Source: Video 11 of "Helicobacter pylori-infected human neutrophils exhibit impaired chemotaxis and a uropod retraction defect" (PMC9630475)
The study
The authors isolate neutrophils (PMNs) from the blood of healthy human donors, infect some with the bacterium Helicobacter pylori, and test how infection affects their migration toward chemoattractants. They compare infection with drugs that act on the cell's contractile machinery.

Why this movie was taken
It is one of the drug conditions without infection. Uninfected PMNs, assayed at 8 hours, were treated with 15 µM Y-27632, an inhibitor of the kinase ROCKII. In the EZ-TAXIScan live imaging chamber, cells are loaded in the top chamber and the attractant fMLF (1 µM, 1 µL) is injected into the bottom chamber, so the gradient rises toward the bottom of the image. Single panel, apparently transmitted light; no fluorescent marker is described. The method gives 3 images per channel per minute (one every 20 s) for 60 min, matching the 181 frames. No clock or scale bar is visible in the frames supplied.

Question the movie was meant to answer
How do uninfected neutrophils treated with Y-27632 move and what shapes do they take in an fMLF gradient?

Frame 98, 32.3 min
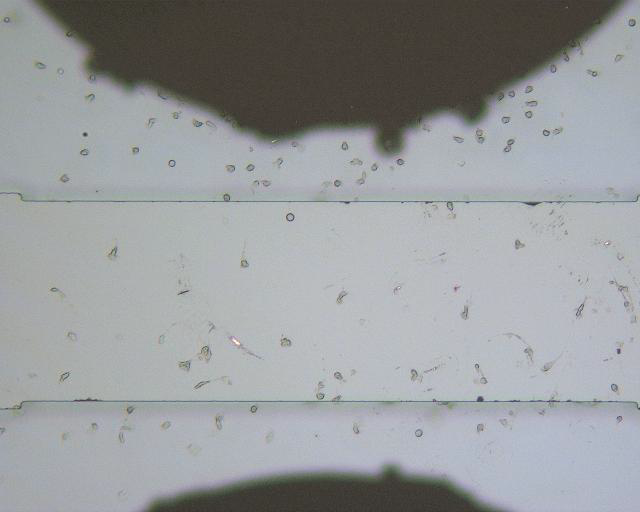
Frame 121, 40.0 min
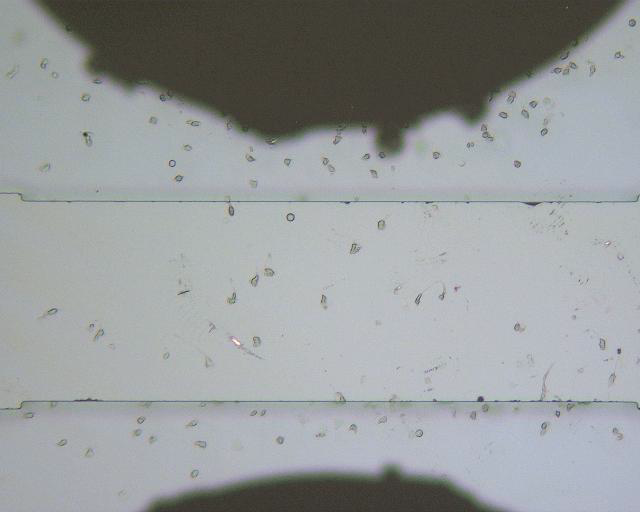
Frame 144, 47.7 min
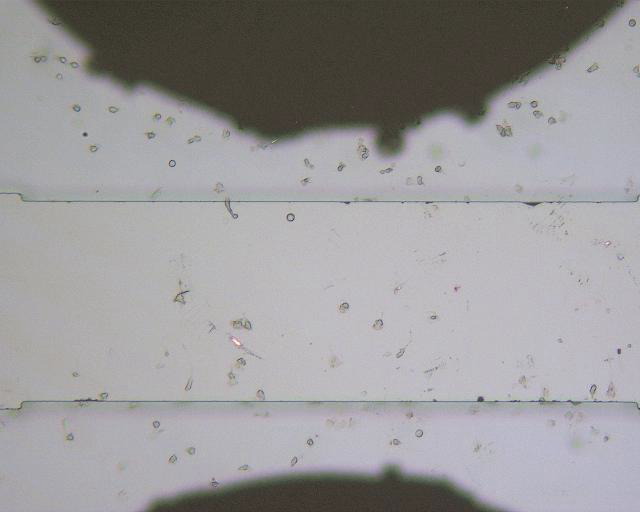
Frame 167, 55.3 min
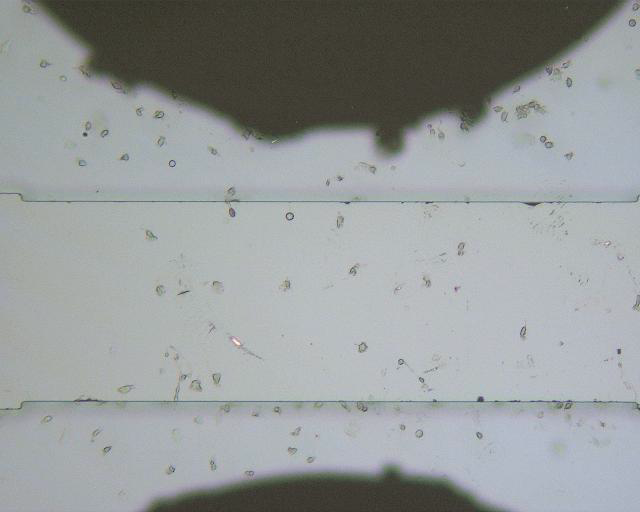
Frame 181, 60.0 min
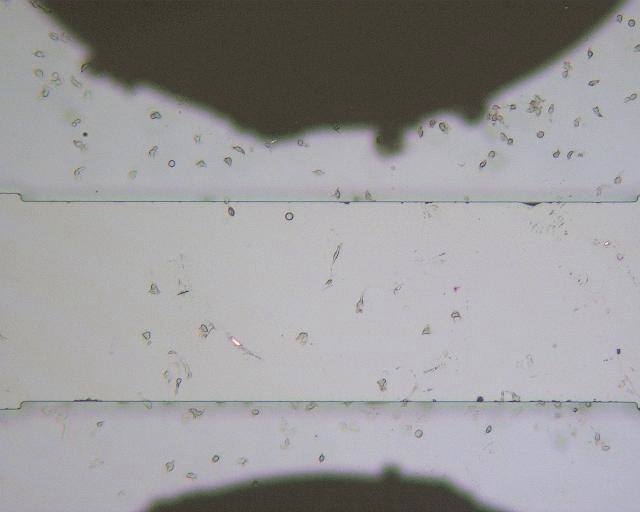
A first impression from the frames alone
One body arches, splits into two moving parts, then the parts rejoin and swap leader. Seen: a compact body no larger than a typical single cell at about 36 min spreads into a sheet, becomes an arch with two dense ends by 38.7 min, and separates by about 45-47 min. The slower part catches the leader near 51 min, joins it in an inverted V and passes it, while the old leader rounds into a knob joined by a thread. Inference: two fronts persisting under weak ROCK signalling could pull a cell apart; rejoining could be membrane fusion, adhesion or an unbroken fine tether. It entered as two lobes, so two adhering cells remain a real alternative.

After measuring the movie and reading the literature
One neutrophil splits in two, then rejoins
One drug-treated white blood cell was seen to spread into an arch, pull itself into two crawling parts on a thinning thread, and about ten minutes later come back together with the slower part in the lead; whether the thread ever broke or the membranes fused could not be tested.

What cannot be settled comes first: the movie has no nuclear or membrane label, so cytoplasmic continuity, mass conservation and fusion are untested, and the full sequence was seen once.

The event itself is real. A Y-27632-treated neutrophil approaches the terrace as one body (frame 88), pushes a narrow front over the step and follows with its dense rear. The two lobes noted by the first reader are most simply the front and rear of one cell. By frames 107-110 it is compact. It then flattens to a pale sheet and becomes an arch with a dense crawling mass at each end.

Both ends advance toward fMLF: 7.3 px/min for the left and 3.0 for the right, against 15.2 for the intact cell. Their separation doubles, from 23 to 47 px. The thread is clear in all seven frames tested to frame 130, faint to 138, and undetectable in all six frames from 139 to 144, while the right part's tail recoils. This suggests a break, but a thread too thin to see would look similar.

The right part then moves sideways to the left part's tail, touches it near frame 147-148 and passes it. The former leader stalls, rounds up, stays joined by a thread and is finally drawn out as a tail. Leader exchange is seen; membrane fusion is not. Against a single cell, the parts' contrast sums to more than the whole, the whole is 1.27 times the typical cell, and each part is nearly cell-sized. No second cell is seen joining, so I keep single origin at 80-85%.

Comparison movies narrow the meaning. An untreated cell (Video 3), an infected drug-free cell (Video 4) and a 4-hour Y-27632 cell (Video 7) each split and rejoin over a shorter time. Of five inspected splits, four rejoined and two of those changed leader; only this one had a long stretch without a detectable thread. A second split in Video 11 had not rejoined by frame 140. Y-27632 is therefore not required, and whether it prolongs separation was not measured.

The source paper reports the static counterpart, dumbbell cells with ruffles at one or both ends (Figs 5A, 7); I found no mention of splitting or reunion. Dendritic cells rupturing into motile pieces are the nearest opened result (PMC7265309). What remains is one reunion under a new leader: a new case of a known kind.

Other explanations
1. Two adhering cells that part and meet again (about 15%). For: whole-body contrast up to 4814, near-cell-sized parts, contrast sum of parts above the whole, two lobes at f97-104. Against: one ordinary-sized body upstream, no second cell seen joining at f88-97, continuous passage over the step, a single compact body at f107-110.
2. Severing followed by membrane fusion (about 10%). For: 6 of 6 frames without detectable tether and tail recoil. Against: two minutes below detection is weak evidence of a break; nothing tests fusion.
3. Severing followed by adhesion without fusion (about 35%). For: the right part heads sideways to the left part's tail tip at f144-148. Against: the later shared thread and dragging look like more than chance contact, though adhesion could give both.
4. Unbroken sub-resolution tether (about 40%). For: visible threads throughout in the Video 3 and Video 4 cases, and the final dragging. Against: no signal at f139-144 (z -1.1 to +1.5) and recoil.
5. Effect peculiar to Y-27632 (unlikely): 2 of 3 comparison cases had no drug. A longer separation under the drug is possible but untested (one event).

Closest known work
Nearest opened: PMC7265309 (passages). Dendritic cells with uncoordinated protrusions, including Y-27632 plus nocodazole, rupture into motile pieces that keep moving up a chemokine gradient. Same: competing fronts pull a leukocyte apart. Differs: cell type, nocodazole or Lfc loss, gels or branched channels. Left as new: a neutrophil, open terrace, and reunion with a change of leader; none of the passages read mentions rejoining, but I did not search that paper for it.
PMC9630475 (source; passages, Figs 5 and 7): same drug and attractant, fixed two-fronted dumbbells; no splitting or rejoining dynamics.
PMC2645504 (opened): model and background of cytofission, with multiple leading edges tearing cells apart; no rejoining in passages read.
PMC13419584 (opened): motile anuclear neutrophil cytoplasts in lung, arising by nuclear loss.
PMC10150694 (abstract only): competing fronts in neutrophil-like HL60 cells at forks, one commits.
PMC3808352 (abstract only): uropod retraction defect.
PMC3308728: could not be opened; a lead only.

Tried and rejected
First tether test with endpoints on the dark tails was positive in nearly every frame; rejected as biased and replaced by a trimmed central-gap test, which found no tether in 6 of 6 frames f139-144. Mass conservation from brightfield contrast: not decisive, and as measured it runs against conservation (about 5100 against 3895). The automatic bridge detector flagged f151-155 but missed the arch phase; many hits were touching cells or in-line tails, so no rates are given. Video 7 f170-181 rejected: two separate cells. The Video 3 case is complicated by a third cell crossing the thread at about f129-134. A Y-27632 requirement is rejected by Videos 3 and 4.

